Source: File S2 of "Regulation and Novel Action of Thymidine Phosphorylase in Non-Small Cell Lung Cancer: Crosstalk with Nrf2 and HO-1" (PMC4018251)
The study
The authors engineer human non-small cell lung cancer cells to overexpress the enzyme thymidine phosphorylase (TP), and study how TP is regulated and what it does to proliferation, migration and the ability to stimulate blood vessel formation.

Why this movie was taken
It is the control film of a scratch assay. The cells are NCI-H292 (human lung mucoepidermoid carcinoma) stably transduced with an empty retroviral vector and a luciferase vector (NCI-EV); a companion film shows TP-overexpressing cells. Cells were grown to full confluence and serum-starved for 24 h to block proliferation, then the monolayer was scratched with a pipette tip. Single greyscale panel from time-lapse microscopy (Zeiss Axiovert 200 M); no fluorescent marker is described. The vertical dark band in the first frame is the scratch, with cell monolayer on both sides. Images were recorded every 30 min over 24 h; the file holds about 60 distinct frames, more than this implies, so exact timing per frame is uncertain. No clock or scale bar is visible.

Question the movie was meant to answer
How do the control cells beside the scratch behave, and how does the cell-free area change, if at all, over time?

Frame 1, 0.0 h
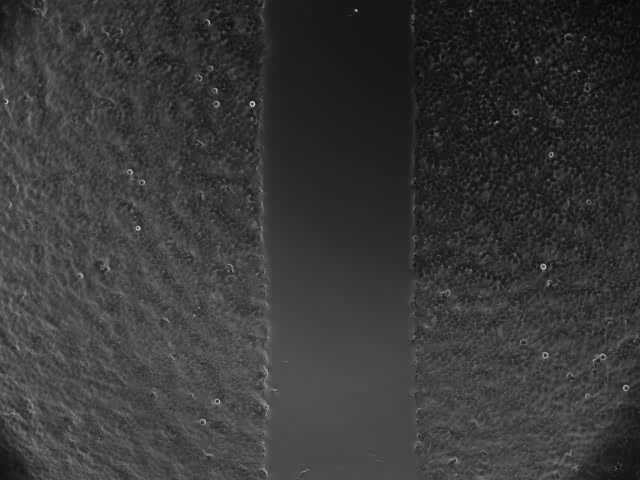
These NCI-H292 cells, an epithelial lung carcinoma line, form a confluent sheet in which neighbours are normally held together by cadherin junctions and anchored to the dish by integrins. The scratch removes a strip of that sheet and gives the cells along each cut a free edge. In other epithelia, wounding and loss of contact on one side activate Rac and Arp2/3-driven actin assembly, so edge cells push out lamellipodia, grip the substrate and pull the cells behind them, often with help from EGF-receptor signalling. Serum starvation should limit division, so any closure would mainly report spreading and migration. These empty-vector cells set the baseline against which extra thymidine phosphorylase is judged.

At this point the sheet is freshly wounded and has not visibly responded. Both margins are nearly straight and parallel, with small irregularities probably left where the tip tore cells away, and no broad protrusions or advancing cells are resolved at this magnification. The gap is almost bare apart from a few specks and fragments. Behind the margins the cells are tightly packed, most clearly in the right-hand sheet. Scattered round, refractile cells sit on or in the layer; they are probably dying or loosely attached, though a few could be in mitosis.

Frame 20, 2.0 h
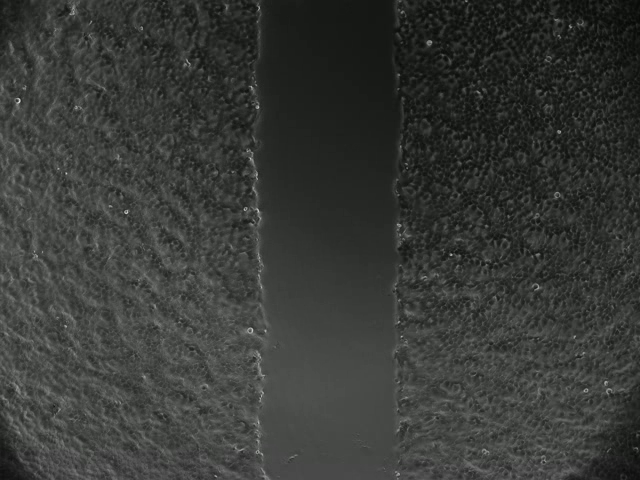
Both sheets have begun a slow, collective advance: the gap is roughly a tenth narrower. Measured against debris stuck to the dish, the two margins each move inward by a small amount, so the sideways displacement of the whole scene is stage drift. Most of the narrowing comes in the first hour and then slows, perhaps reflecting early spreading of edge cells before sustained crawling. The left margin becomes more scalloped, with bright, raised cells along it, which suggests uneven traction or contraction. No cells break away, so junctions probably still hold the front together, though lamellipodia are not resolved.

The earlier reading of the round cells needs revising. Several in the left sheet, including one near the margin, become doublets and then lose their refractility, which fits mitosis, cytokinesis and respreading better than death. Starvation therefore probably has not stopped all division, although these few events are unlikely to explain the edge advance.

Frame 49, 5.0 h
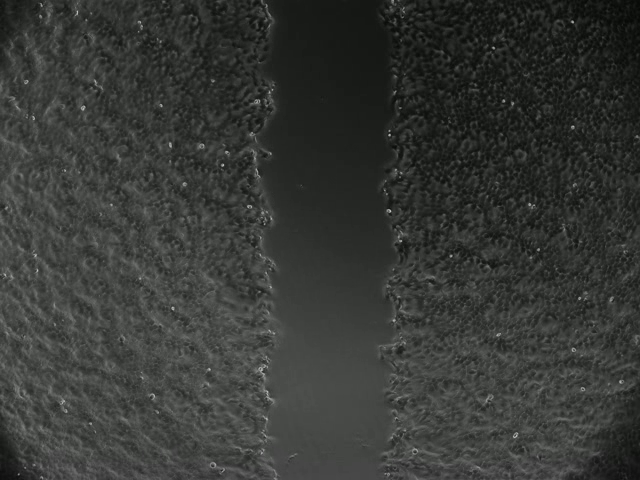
The edge cells have moved from a small initial shift to sustained, uneven crawling. The gap narrows by about another eighth, with both margins contributing almost equally, and roughly twice as fast in the second half of the interval. The once nearly straight fronts become lobed. On the left, a narrow process emerges early, lengthens into the gap and then bends while staying attached, and the cells just above it later bulge forward as a group. The stretch just below lags, with a smooth, bright rim.

This pattern suggests that some edge cells gain stronger Rac-driven protrusion and integrin grip, pulling neighbours through their junctions, while the lagging stretch may be held back by contractile actomyosin. Cells near the front look looser and more individually distinct. Only cells within roughly the nearest third of a gap width behind each margin move inward; the deeper sheet stays put, so the front is stretching away from it rather than being pushed by growth deep in the sheet.

Newly rounded cells appear in the left sheet; some may be dividing, but others could be dying, so continued division remains uncertain.

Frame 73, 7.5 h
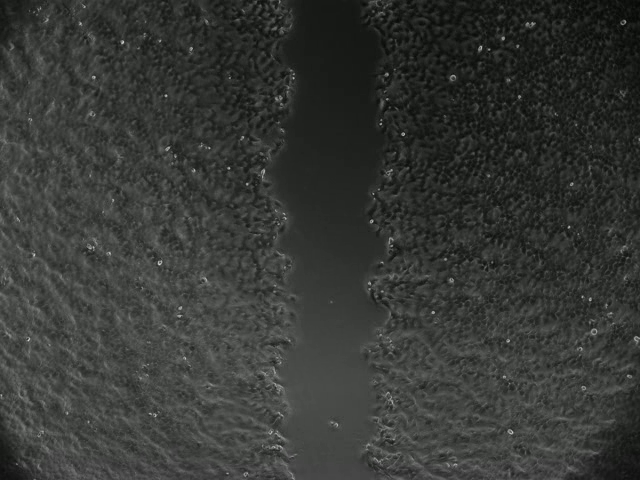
The two sheets are now closing the wound faster: the gap narrows by roughly a quarter, about twice the previous share in slightly less time, with the two fronts contributing about equally. On the right, a small group of edge cells pushes out by about 6 h into a blunt lobe, with a streak of elongated cells stretching back into the sheet behind it. In other epithelia, such fingers form when leader cells pull followers through cadherin junctions, so traction is probably being passed rearward here. Inward motion supports this: it now reaches more than half a gap width behind each front, deeper than at 5 h, while cells farther back stay still. The forces themselves are not visible.

Just below this lobe, the right margin draws into a smooth, bright, concave arc between two protruding groups, the shape expected of an edge under tension, though no actin cable can be seen. On the left, the earlier process shortens into a broader lobe as neighbours catch up, while the bay below stays recessed with a smooth rim, which would also suit contractile restraint.

Cells behind both fronts look looser and elongated, favouring spreading and migration over growth. At least two round cells, at and just behind the right front, stay round for about two hours and travel with the sheet, which suggests dying or loosely attached cells more than mitosis.

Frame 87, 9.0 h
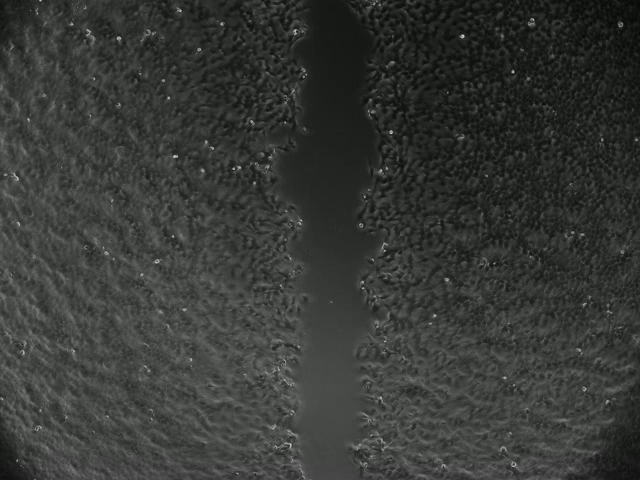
Both sheets keep advancing: the gap narrows by roughly another quarter in about 1.5 h, but since that share comes from a smaller gap, the fronts themselves are only slightly faster than before. Fronts approach from both sides, and no cells cross or bridge the gap yet. The lead lobe on the right gains little while neighbouring stretches catch up, suggesting that traction is now shared by many edge cells rather than a few leaders.

The left front above the lagging bay moves forward, and elongated cells extend into the gap around a narrow, smooth recess. This could be open substrate or a thin lamella; the contrast cannot settle it. On the right, slender cells align along a concave stretch between lobes, as expected where tension runs along the edge, although no actin cable is visible.

A round cell at the right front persists and travels with it, still favouring a dying or loosely attached cell. Deeper in that sheet, another rounds up and looks like a doublet within about half an hour, consistent with occasional division. Migration and spreading probably still dominate closure.

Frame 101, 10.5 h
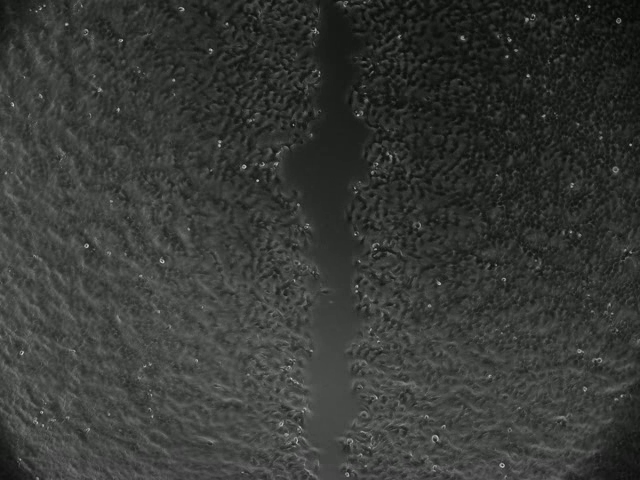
Both sheets are now crawling inward as broad fronts: the gap loses more than a third of its width, the largest fractional loss per interval so far, and the closing speed itself rises by somewhat under a fifth. A speck stuck to the dish stays put, so both edges truly advance, by similar amounts on the two sides. On the right, the recess beneath the lead lobe fills in and that front straightens, supporting the idea that traction is shared by many edge cells. Inward motion now reaches almost a full original gap width behind each front, so more follower cells have joined. A slender process projects from the left front into the gap, probably a protruding edge cell, but no bridge forms.

The lagging left bay barely moves and keeps its smooth rim. A contractile cable could restrain it, but poor local grip or damaged substrate would look similar. Cells have nearly closed off the smooth recess above it, as either trapped bare substrate or a thin lamella.

In the right sheet, a cell rounds up and loses that shape soon afterward, consistent with division. The round cell at the right front stays round, so it is still more likely dying or loosely attached.

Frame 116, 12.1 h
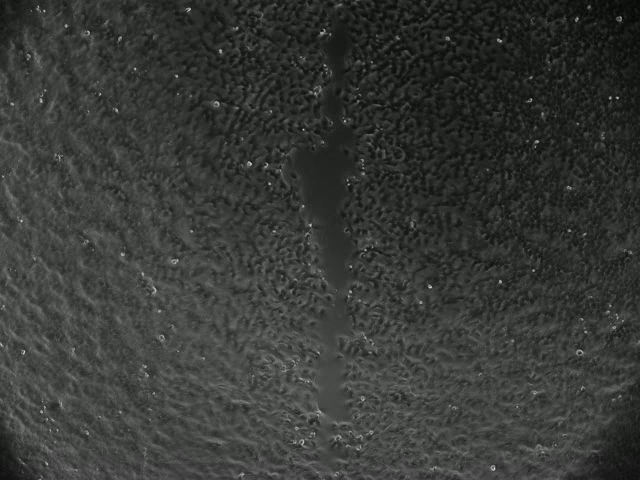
The two sheets bring their fronts together, and the gap loses more than half of its mean width. That larger share is taken from a smaller gap: the closing speed is about the same as in the previous interval, so the cells are not crawling faster. Opposing cells nearly meet at several necks and have already joined near one end of the wound, though any new cadherin junctions cannot be resolved.

The slender process on the left front is absorbed as neighbours advance into a broad wedge, so protrusion is again followed by collective movement. The right front fills its concave stretch. The left bay still lags, but its rim now has a thin, flat band, probably a lamella, suggesting its cells can spread there and weakening the damaged-substrate explanation. The smooth recess above it becomes hard to distinguish, probably as cells cover it.

Two round cells in the right sheet become doublets and then fade or flatten, consistent with division, while those beside the left bay stay round. Migration still dominates closure.

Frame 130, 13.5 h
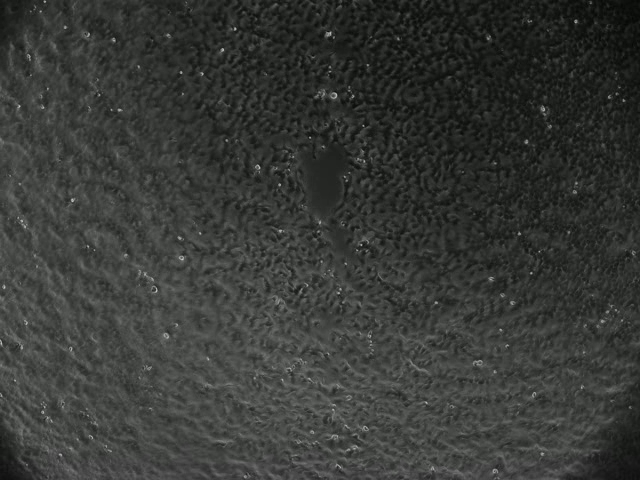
The two sheets now meet along most of the wound, turning one long gap into an isolated hole and a short, narrow tail, with roughly two-thirds or more of the remaining open area lost. Narrow stretches join first, and contact then spreads along the fronts like a zip: the upper channel is largely covered by about 13.0 h, and the lower pocket soon after. Cells probably halt protrusion and build cadherin junctions where they touch, but neither is resolved. Faint smooth patches along the seam may be thin, spread cells or lamellae.

The hole persists beside the lagging left bay, where the gap was widest. Cells on the right nearly meet a bright cell on the left front, pinching the hole from its tail. Its rounded rim would suit a contractile cable, but crawling from all sides could also produce it.

A round cell in the left sheet becomes irregular and flattens, consistent with division. Another rounds up at the upper seam; its fate is unclear.

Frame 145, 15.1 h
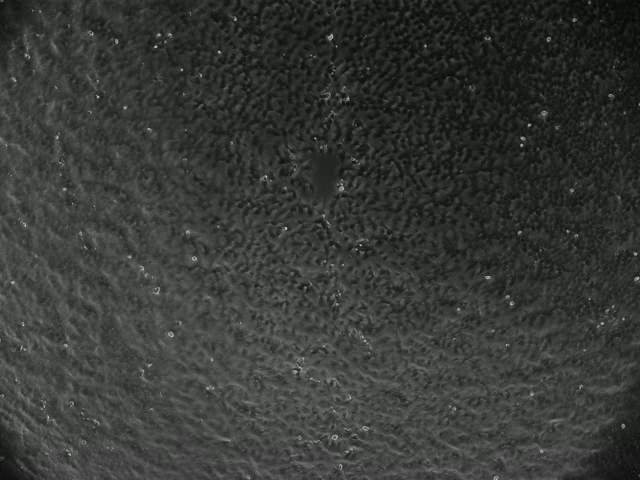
The cells ringing the last hole keep crawling into it, cutting its open area by more than half, while the narrow tail below is covered by 15.1 h. Closure now comes from several sides: the hole shrinks in both length and width, and by 14.6 h a flat, faint band extends inward from its left and lower rim, probably spread lamellae. The once-lagging left bay now contributes clearly, so its earlier delay looks more like slow spreading than damaged substrate. A contractile cable may assist, but the spreading rim favours crawling as the main drive.

Small bright bodies now line the joined seam. They may be debris swept together by the two fronts, or dying cells squeezed out as they meet. The round cell left of the hole becomes irregular, with fragments beside it, suggesting death more than division. In the right sheet, a cell rounds up at 14.0 h, becomes a doublet and fades by 15.1 h, consistent with another division.

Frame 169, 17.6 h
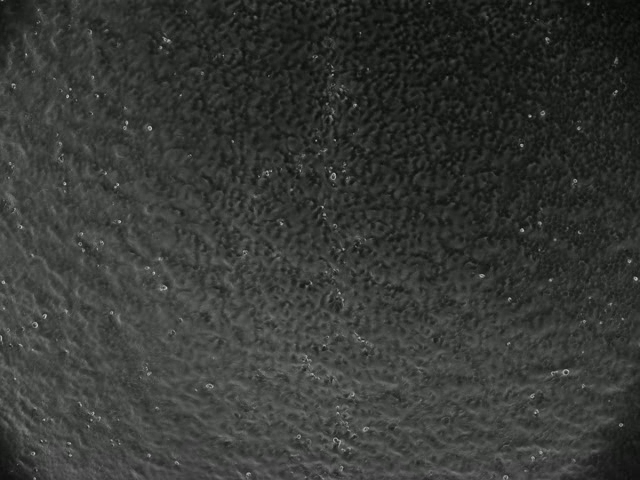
The cells complete closure of the wound: those around the last hole crawl in until it shrinks to a narrow slit by about 16.0 h, leaves only a faint smooth patch at 16.6 h, and is covered by about 17.1 h. The hole shrinks in both length and width and stays longer than wide instead of rounding up. That fits crawling lamellae better than a strong purse-string cable, though a weak cable could still assist. The faint patch was probably covered by thin, spread cells that then filled in. Inward movement of the cells behind the seam also dies away over this interval. With no free edge left, contact inhibition probably quiets protrusion and junctions mature across the seam, but neither is resolved.

Bright bodies persist along the seam. A bright round cell on the right rim at the start becomes an irregular cluster of small bodies, and a larger round cell stands at the same spot from 16.6 h; death and extrusion seem more likely than mitosis, but whether it is the same cell is uncertain. The irregular cell left of the former hole never respreads, supporting death. Another round cell in the left sheet had already been round for about four hours before this interval; it elongates and fades by 17 h, which suggests a dying or loosely attached cell more than division.

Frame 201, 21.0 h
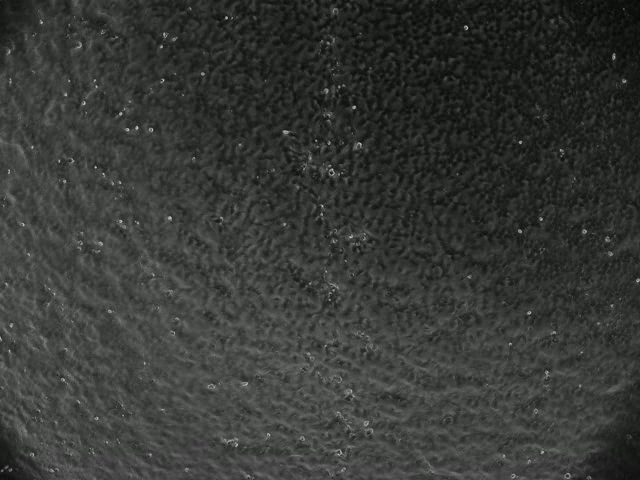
The cells keep the wound sealed: no gap reopens, and the line of bright bodies marking the seam hardly shifts sideways, so the net inward advance has stopped. This fits contact inhibition of locomotion and maturing junctions, with opposing cells balancing each other's traction, though neither junctions nor forces are resolved.

Scattered cell turnover continues. The large round cell on the seam is still round after about four hours, which favours a dying, extruded cell over mitosis. The irregular cell left of the former hole vanishes by 18.8 h, probably by detaching or fragmenting. In the left sheet, round cells appear at 18.1 h and 19.3 h, each gone by the next view, consistent with brief mitotic rounding or with loose cells drifting past. Another there stays round until 20.4 h, then becomes faint and irregular, more like death.

Beside the former hole, irregular, bright-edged cells become more conspicuous, perhaps through crowding or local death.

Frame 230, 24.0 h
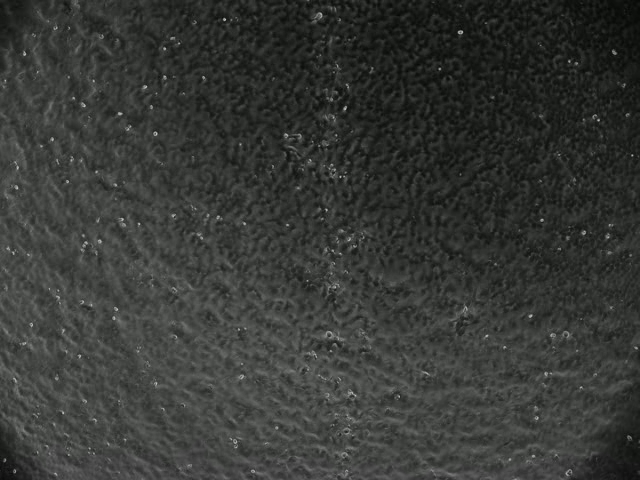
The cells hold the closed wound as a continuous sheet: no gap reopens and the seam stays in place, consistent with stable cell-cell contact limiting further net migration. What continues is local turnover.

Beside the former hole, the round body with a dark centre, already flanked by small bright bodies, shrinks but stays recognizable until about 23.1 h, then gives way to a cluster of small bodies by 23.6 h. Having stayed round for about six hours, it fits death and fragmentation far better than division. The irregular cells just to its left develop brighter, raised edges by about 23.1 h, perhaps as they retract or loosen. In the left sheet, small bright bodies gather around an irregular cell from about 21.6 h and persist to the end, probably fragments of dying cells, though drifting debris could also collect there. A similar rough patch begins to show in the right sheet at about 23.1 h and is clear by 23.6 h. Prolonged serum starvation may contribute, but that is a guess.

Thus, these control cells close the scratch mainly by collective migration by about 17 h and keep it closed.

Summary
NCI-H292 cells form a cohesive epithelial sheet, and scratching gives the cells along each cut a free edge. In other epithelia, such cells extend actin-driven lamellipodia, grip through integrins and pull followers through cadherin junctions; none of these molecules is visible here. Both sheets advance slowly at first, then develop lobes and uneven fronts by 5–7.5 h. Cells behind the fronts loosen and elongate, and the band of inward-moving cells deepens from about a third of a gap width at 5 h to about one original gap width by 10.5–12 h, while the sheet beyond it stays still. This fits spreading and collective migration. The two sides contribute about equally. The gap has lost about 40% of its width by 7.5 h and most of the rest by 12.1 h, when the fronts have begun to join. They join along most of the wound by about 13.5 h, leaving a hole beside a lagging left bay. Cells crawl into this hole from several sides and cover it by about 17.1 h. Afterward the sheet stays continuous and inward movement stops, consistent with contact inhibition. Rounding, probable division and probable death continue locally to 24 h.

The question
The control cells beside the scratch move inward collectively from both sides and close the cell-free area completely. The gap is straight and wide at 0.0 h, narrower and lobed at 7.5 h, a chain of narrow necks and pockets at 12.1 h, one small hole at 15.1 h, and absent at 24.0 h. The movie answers this clearly for closure. It holds 48 distinct images, which matches one every 30 min, so times are good to about half an hour. It answers the mechanism only partly: advancing edges and stretched followers favour migration and spreading, but occasional apparent divisions mean proliferation is not excluded. It cannot by itself show any effect of thymidine phosphorylase. In the companion film, TP-overexpressing cells narrow their gap by a similar share to 7.5 h but then fall behind and still have roughly an eighth of it open at 24 h; one film of each is suggestive, not proof.

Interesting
1. Closure accelerates while more followers join: the gap loses about 2% of its original width per hour at 1–3 h, about 9% from 5.5 to 9 h and about 11% from 9 to 11.5 h, as the moving band deepens behind both fronts. Traction may recruit followers rearward. In MDCK sheets, EGFR-dependent ERK activity spreads from leaders to followers (PMC8548211), and in wounded NCI-H292 layers EGFR inhibition abolishes the faster closure induced by TGF-α (PMC4710048). I am confident of the acceleration and the deepening band, but not of the mechanism. Traction microscopy and an ERK reporter with EGFR inhibition could test it.

2. Some round cells become doublets and flatten, suggesting division despite starvation. Others stay round for four hours or more before fading or fragmenting, which suggests death or detachment. Serum-free NCI-H292 wounds elsewhere still showed about 12–22% BrdU-positive nuclei after the first day (PMC1315328), and larger 3 mm wounds in this line need proliferation to close (PMC4710048). Here the still deep sheet argues against growth there pushing the fronts, though division within the moving bands could help. I am moderately confident. A histone reporter, EdU labelling and a mitotic blocker would measure division and its contribution to closure.

3. Bright bodies collect along the seam and persist to 24.0 h, after migration stops. Colliding fronts may extrude dying cells, or simply sweep debris together. The line is clear, but its origin is uncertain. Live caspase-3 and membrane-integrity dyes, with gentle washing after closure, could separate these.

